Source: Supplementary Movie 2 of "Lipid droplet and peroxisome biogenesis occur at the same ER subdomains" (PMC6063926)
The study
The authors ask where in the endoplasmic reticulum (ER) lipid droplets and peroxisomes form, using yeast, mammalian cells and C. elegans. In mammalian cells they study MCTP2, an ER membrane protein.

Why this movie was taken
It follows peroxisomes over time alongside the other two markers in live COS7 cells transiently co-transfected with three plasmids. YFP-MCTP2 (RHD) is the C-terminal, membrane-embedded part of human MCTP2; CFP-SKL marks peroxisomes. The mCherry marker is uncertain: the movie's heading and the main text say LiveDrop-mCherry (nascent and mature lipid droplets), but the detailed description says Sec61-mCherry (ER). Colours are not stated; presumably green is YFP, red mCherry and blue CFP. One small cropped field is shown on a black background. Each frame is a single plane from a deconvolved stack of 20 images (0.3 µm steps), taken every 12 s for 2.5 min. No clock is printed. Scale bar 10 µm.

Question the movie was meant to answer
How do peroxisomes behave over time relative to sites carrying the MCTP2 and mCherry markers?

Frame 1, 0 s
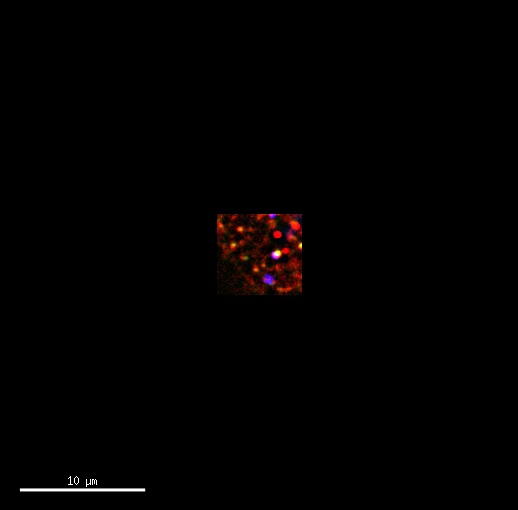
The endoplasmic reticulum (ER) of this COS7 cell is where lipid droplets begin, as neutral lipid collects between the two membrane leaflets and buds toward the cytosol. Peroxisomes import enzymes tagged with SKL and multiply mainly by growth and division, but the ER can also supply membrane and lipid to them. MCTP2's RHD is a hairpin-like membrane domain related to those of reticulons, which favour curved ER. The experiment asks whether peroxisomes stay with, or merely pass, ER sites carrying this domain and the mCherry marker.

Taking the presumed channel assignment, the MCTP2 domain is concentrated in small puncta, most of them also carrying mCherry. One peroxisome lies against the brightest double-positive spot, partly overlapping it, with a further mCherry body just beyond. Another peroxisome, roughly 0.8 µm across, sits alone about 2 µm away, though a faint MCTP2 punctum lies at its edge. Several compact, round mCherry bodies lack obvious MCTP2 and stand out from a weaker, net-like background. That fits LiveDrop, which other work shows moving from the ER onto all newly made droplets (PMC5035145), better than Sec61: in the study's Sec61-mCherry cell the bright compact bodies all carry MCTP2. It does not settle the label. A single plane shows proximity at this resolution, and cannot tell a stable contact or a birthplace from a chance encounter.

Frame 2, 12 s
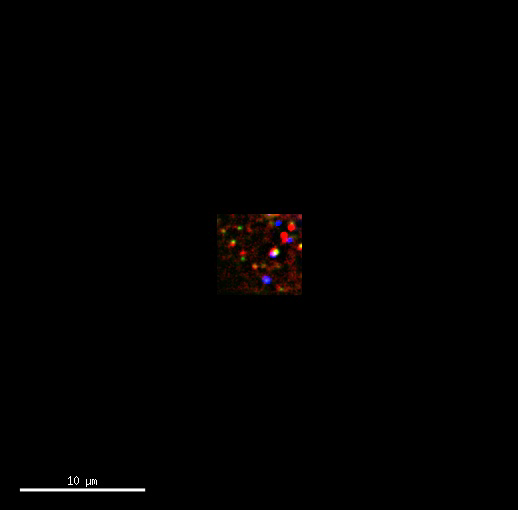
The peroxisome paired with the MCTP2/mCherry spot keeps its partner over this interval. The pair shifts together by about 0.2 µm and still overlaps, with the MCTP2 side facing the same way. That is compatible with a tether or shared ER attachment, but the isolated peroxisome about 2 µm away shifts by nearly the same amount and direction, so the local cytoplasm may simply have carried all of them.

The mCherry body just beyond the pair is no longer there. A small mCherry lobe now adjoins the larger round body, which has itself moved about 0.6 µm, so the small one may have left to join it; motion out of the plane is equally possible. A compact peroxisome now lies against these bodies, without obvious MCTP2. A blurred peroxisome signal lay about 0.5 µm away at 0 s, so this one probably came into focus. Another peroxisome has probably moved inward from the upper edge, where one was already cut by the border. Neither shows new formation.

The isolated peroxisome now has its MCTP2 punctum directly over it, with their centres coinciding in this plane. Even the peroxisome away from the bright spot therefore meets this domain. Some fainter MCTP2 and mCherry puncta now look separate, perhaps from movement between channel exposures.

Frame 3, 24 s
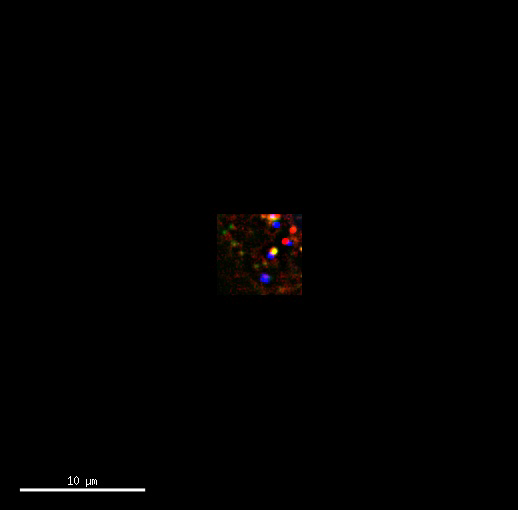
The peroxisome paired with the MCTP2/mCherry spot stays in contact but overlaps it less. The spot shifts about 0.15 µm and the peroxisome about 0.2 µm, roughly the same way but not quite in parallel, so their centres move from about 0.3 to 0.4 µm apart and only a narrow shared edge remains. The link, if there is one, therefore allows some slippage or rotation, and a small change in depth would look similar.

A second peroxisome keeps its place beside an mCherry body without obvious MCTP2, though both have moved. Contact can thus persist for 12 s without a detectable MCTP2 spot, so persistence alone does not show that this domain holds peroxisomes. That body is now a single round spot. Its lobe may have merged with it, but one of the two leaving focus is equally plausible.

At the upper edge, a cluster carrying all three markers has come into view against the nearby peroxisome, probably by moving inward rather than forming there. The faint MCTP2 and mCherry puncta that looked separate coincide again, favouring motion between exposures. The MCTP2 punctum over the isolated peroxisome has become a faint, drawn-out patch toward its edge, so that association loosens or tilts but is not lost.

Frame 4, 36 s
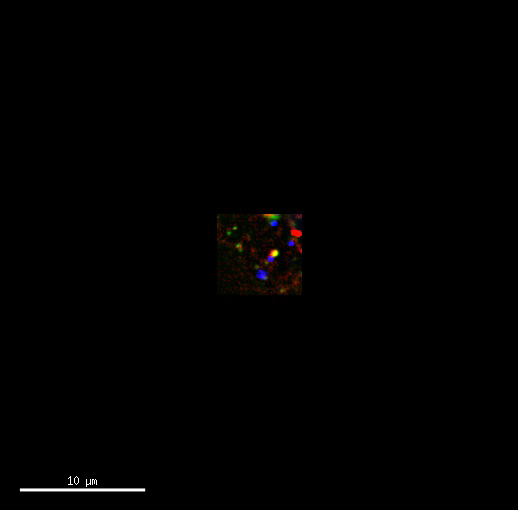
The peroxisome beside the MCTP2/mCherry spot keeps its partner for a fourth time point: both shift about 0.2 µm in the same general direction, and the spot's mCherry-rich side still touches the peroxisome. The isolated peroxisome moves the opposite way, so shared flow does not explain this step, and the case for a physical link or shared ER attachment grows stronger.

By contrast, the second peroxisome barely moves but loses the mCherry body beside it, which lacked obvious MCTP2. An elongated mCherry body now lies about 0.9 µm away, near where another round one was, so the partner probably moved there and adjoined it; departure from focus remains possible. Its length suggests two adjacent droplets, without showing fusion. One lasting and one lost contact fit a stabilising role for MCTP2 but cannot establish it.

The isolated peroxisome moves about 0.4 µm and keeps a faint MCTP2 punctum at its edge, which has shifted with it over part of that distance. At the upper edge, the peroxisome stays beside the cluster, whose MCTP2 and mCherry are now offset.

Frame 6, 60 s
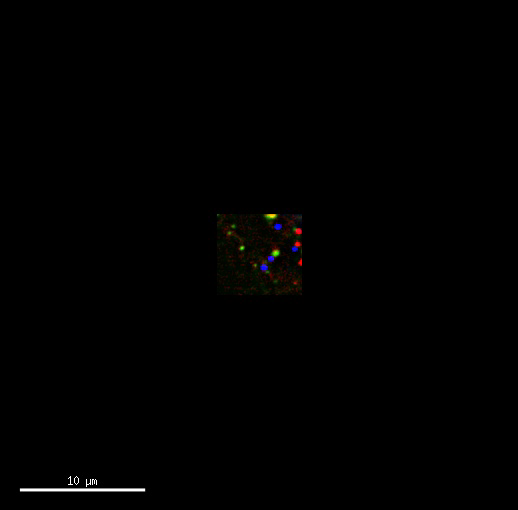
The peroxisome paired with the MCTP2/mCherry spot backs off, then returns. At 48 s it moves about 0.3 µm away, with the spot's mCherry side toward it and little or no overlap; by 60 s it touches the spot again. This looks like a flexible link or shared ER attachment, though chance return or depth shifts could mimic it. The spot now looks dominated by MCTP2, but mCherry has faded across the whole field while MCTP2 has held steady, so bleaching can explain this without the site losing its mCherry protein.

Elsewhere the stabilising role suggested earlier weakens. The upper peroxisome drifts off its MCTP2/mCherry cluster, leaving a clear gap, while the second peroxisome has an mCherry body beside it again, still without obvious MCTP2. The elongated mCherry body has probably resolved into two round ones, one returning to that peroxisome, which favours adjacent droplets over fusion; another body entering the plane is possible.

The formerly isolated peroxisome moves about 0.7 µm toward the paired one, and its faint MCTP2 punctum shifts the same way but only about 0.3 µm, ending at its edge. Its smaller profile could reflect focus and does not show division. A faint mCherry strand between MCTP2 puncta is probably an ER tubule.

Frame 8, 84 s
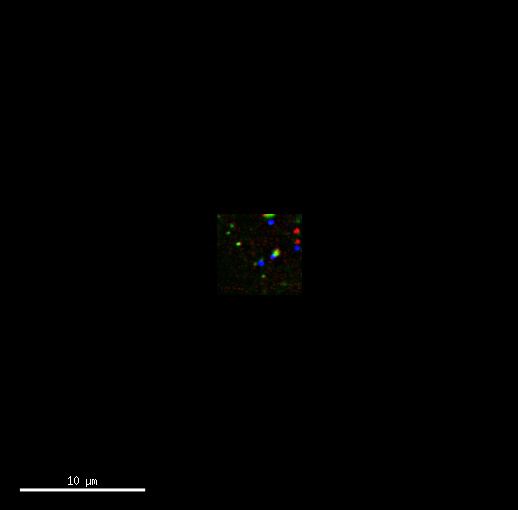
The paired peroxisome again separates slightly from its MCTP2/mCherry spot and comes back: a narrow gap at 72 s is replaced by clear overlap at 84 s. A second excursion and return makes a chance encounter less likely and fits a flexible tether or shared ER attachment, though movement in depth could still contribute.

The upper peroxisome, which had drifted off, moves steadily back about 0.7 µm to lie close to its MCTP2/mCherry cluster, so its earlier departure is weaker evidence against association than it seemed. The formerly isolated peroxisome moves away from the paired one and now abuts a small MCTP2 spot, with another faint patch at its edge, while the spot formerly beside it ends about 1 µm away. Its MCTP2 contacts therefore seem exchangeable.

The second peroxisome stays with its mCherry body, still without obvious MCTP2, so detectable MCTP2 is not needed for such proximity. No peroxisome visibly forms or divides.

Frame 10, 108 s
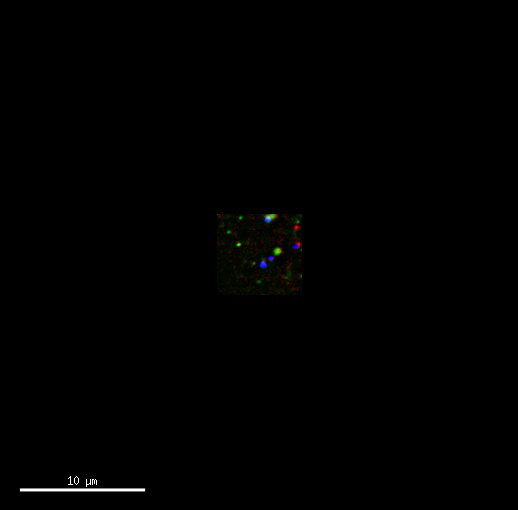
The paired peroxisome loosens from its MCTP2/mCherry spot for a third time. Still touching at 96 s, the two are separated by a thin gap at 108 s, their centres having gone from about 0.4 to 0.8 µm apart. A loose tether could allow this, but the formerly isolated peroxisome has meanwhile come almost into contact on the other side, so peroxisome–peroxisome encounters may also shape these movements. That neighbour leaves the small MCTP2 spot it abutted, though a faint patch remains at its edge, again suggesting exchangeable contacts.

The upper peroxisome holds its position until 96 s, then overlaps its cluster at 108 s as all three markers converge. Its return to the same cluster favours recurrent association, although chance or overlap in depth remains possible.

The second peroxisome now overlaps its mCherry body, still without obvious MCTP2. That body moves away from the other round one, further supporting two separate droplets if mCherry is LiveDrop.

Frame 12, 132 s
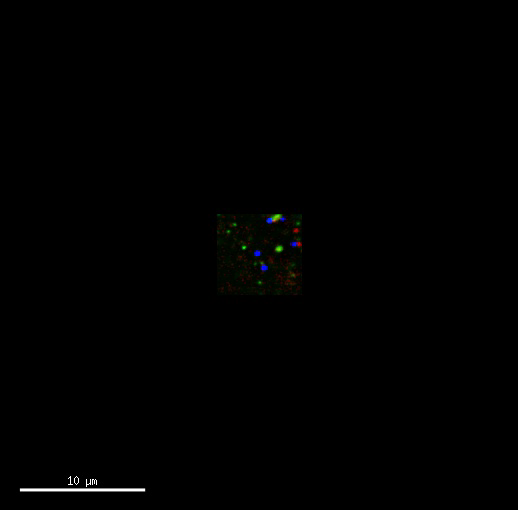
The paired peroxisome finally leaves its MCTP2/mCherry spot instead of returning. Their centres are about 1.1 µm apart at 120 s, while the peroxisome touches its neighbour; it then jumps roughly 1 µm in 12 s, ending about 1.8 µm from the spot, which hardly moves. The two peroxisomes might have exchanged places unseen, but neither remains at the spot. The tether suggested earlier was therefore at most temporary, and recurrent confinement near the same ER could explain the returns. Motor transport or a moving ER tubule could produce the jump.

The neighbour shifts only 0.3 µm and keeps a faint MCTP2 patch at its edge. The upper peroxisome remains against its cluster, and a second now lies on the cluster's opposite side, probably having entered from beyond the field or focal plane, with no division or new formation seen. The second peroxisome still adjoins its mCherry body without obvious MCTP2, so proximity again outlasts any detectable need for this domain.

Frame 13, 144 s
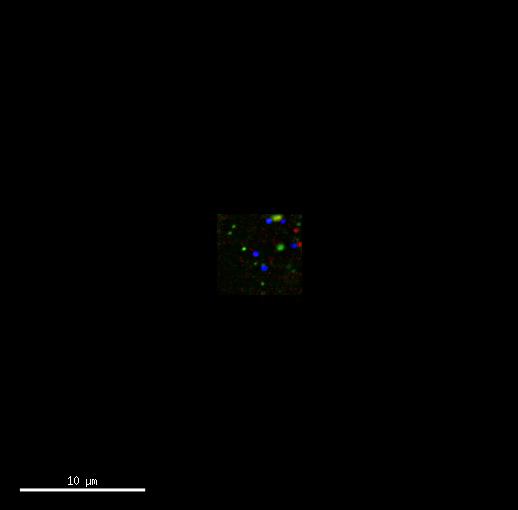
The departed peroxisome does not return to its MCTP2/mCherry spot. Its fast displacement is over: it moves only about 0.15 µm, as does the spot, and their separation widens slightly to about 2 µm. A brief run along a microtubule or a pull from a moving ER tubule, followed by renewed confinement, would fit this jump and pause. The peroxisome also remains about 1 µm from the nearest bright MCTP2 punctum, so it has not visibly exchanged one MCTP2 site for another.

The other associations largely hold. The neighbour barely moves and keeps its MCTP2 patch, and the two upper peroxisomes still flank their cluster, the newer one sitting slightly looser. MCTP2 and mCherry overlap more fully in that cluster, perhaps from a small movement or depth shift. The abandoned spot keeps its MCTP2 but has almost no mCherry left; the ER background has faded about as strongly since the start, so bleaching is the likeliest reason and the loss need not be tied to the peroxisome's departure. The second peroxisome still adjoins its mCherry body without obvious MCTP2. Peroxisomes therefore often linger near marked sites but can leave, and none visibly forms there.

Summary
The ER can supply lipid and membrane to lipid droplets and peroxisomes. MCTP2's RHD sits in that membrane, and in this COS7 cell it concentrates in puncta, if the presumed channels are right. Compact, round mCherry bodies suggest LiveDrop-labelled droplets, though the label stays uncertain. Peroxisomes mostly jitter locally, often beside a marked site. One touches an MCTP2/mCherry spot from 0 to 36 s, loosens and returns at 48–60 s and 72–84 s, separates again by 108 s, then moves about 1 µm between 120 and 132 s. It ends about 2 µm from the spot, which hardly moves. A neighbouring peroxisome overlaps or adjoins one faint MCTP2 punctum from 0 to 60 s, then parts from it and stays near another from 72 s on. An upper peroxisome leaves its MCTP2/mCherry cluster by 60 s, returns by 84 s and stays; a second flanks the cluster from 132 s. Another repeatedly adjoins an mCherry body without obvious MCTP2. A flexible tether, shared ER or local confinement could explain such recurrent contacts; in other cells ACBD5 and VAPB tether peroxisomes to ER, and losing ACBD5 makes peroxisomes move more (PMC5294785). Motor transport or a moving ER tubule could explain the departure. No peroxisome visibly forms or divides.

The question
The movie answers partly. Peroxisomes often linger near, leave and sometimes revisit sites carrying MCTP2 and mCherry, so association is recurrent but not permanent. The frames at 0–36, 60 and 84 s show persistence and return at one spot; 132 and 144 s show lasting departure. The upper cluster shows separation at 60 s and renewed contact at 84–144 s. A companion movie of the same experiment shows the other extreme: two peroxisomes keep their centres within about 0.4 µm of MCTP2 spots for the whole 144 s. However, contact with an mCherry body lacking obvious MCTP2 (12–24 and 48–144 s) shows that detectable MCTP2 is not required for proximity. One small field, a single plane, 12 s sampling and the uncertain mCherry label leave tethering, chance and ER identity unresolved. Nothing here demonstrates peroxisome birth at these sites.

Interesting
First, some mCherry spots carry strong MCTP2, while the round body beside the second peroxisome shows none. A third kind lies between: another round body has an MCTP2 punctum at its edge at 12 and 48 s but not in most frames. If mCherry is LiveDrop, MCTP2 might mark nascent droplets still embedded in ER, and bodies without it might be mature. This is a guess. Inducing droplets with oleate and following both markers with a neutral-lipid dye would test it.

Second, the formerly isolated peroxisome changes MCTP2 partners at about 60–72 s: its first punctum ends about 1 µm away by 84 s, and a second, nearly stationary one stays within about 0.5 µm of it to the end. Peroxisomes may be handed between ER sites. Confidence is moderate for the change of neighbour and low for a physical link. Faster volumetric imaging would test it. The fading of mCherry at the abandoned spot is not good evidence that a droplet left, because the ER background fades about as much and MCTP2 spots in the companion movie lose mCherry while keeping their peroxisomes.

Third, three small MCTP2 puncta occupy nearly the same positions at 60 and 144 s, with a faint mCherry strand among them at 60 s. Two stay near their places, but one is apparently displaced by about 1 µm between 84 and 96 s and is back by 144 s. They may be lasting ER subdomains on tubules that themselves swing or slide, perhaps at bends or junctions. Confidence is moderate for persistence and low for location. Fast super-resolution imaging with a separate ER marker would show where they sit.

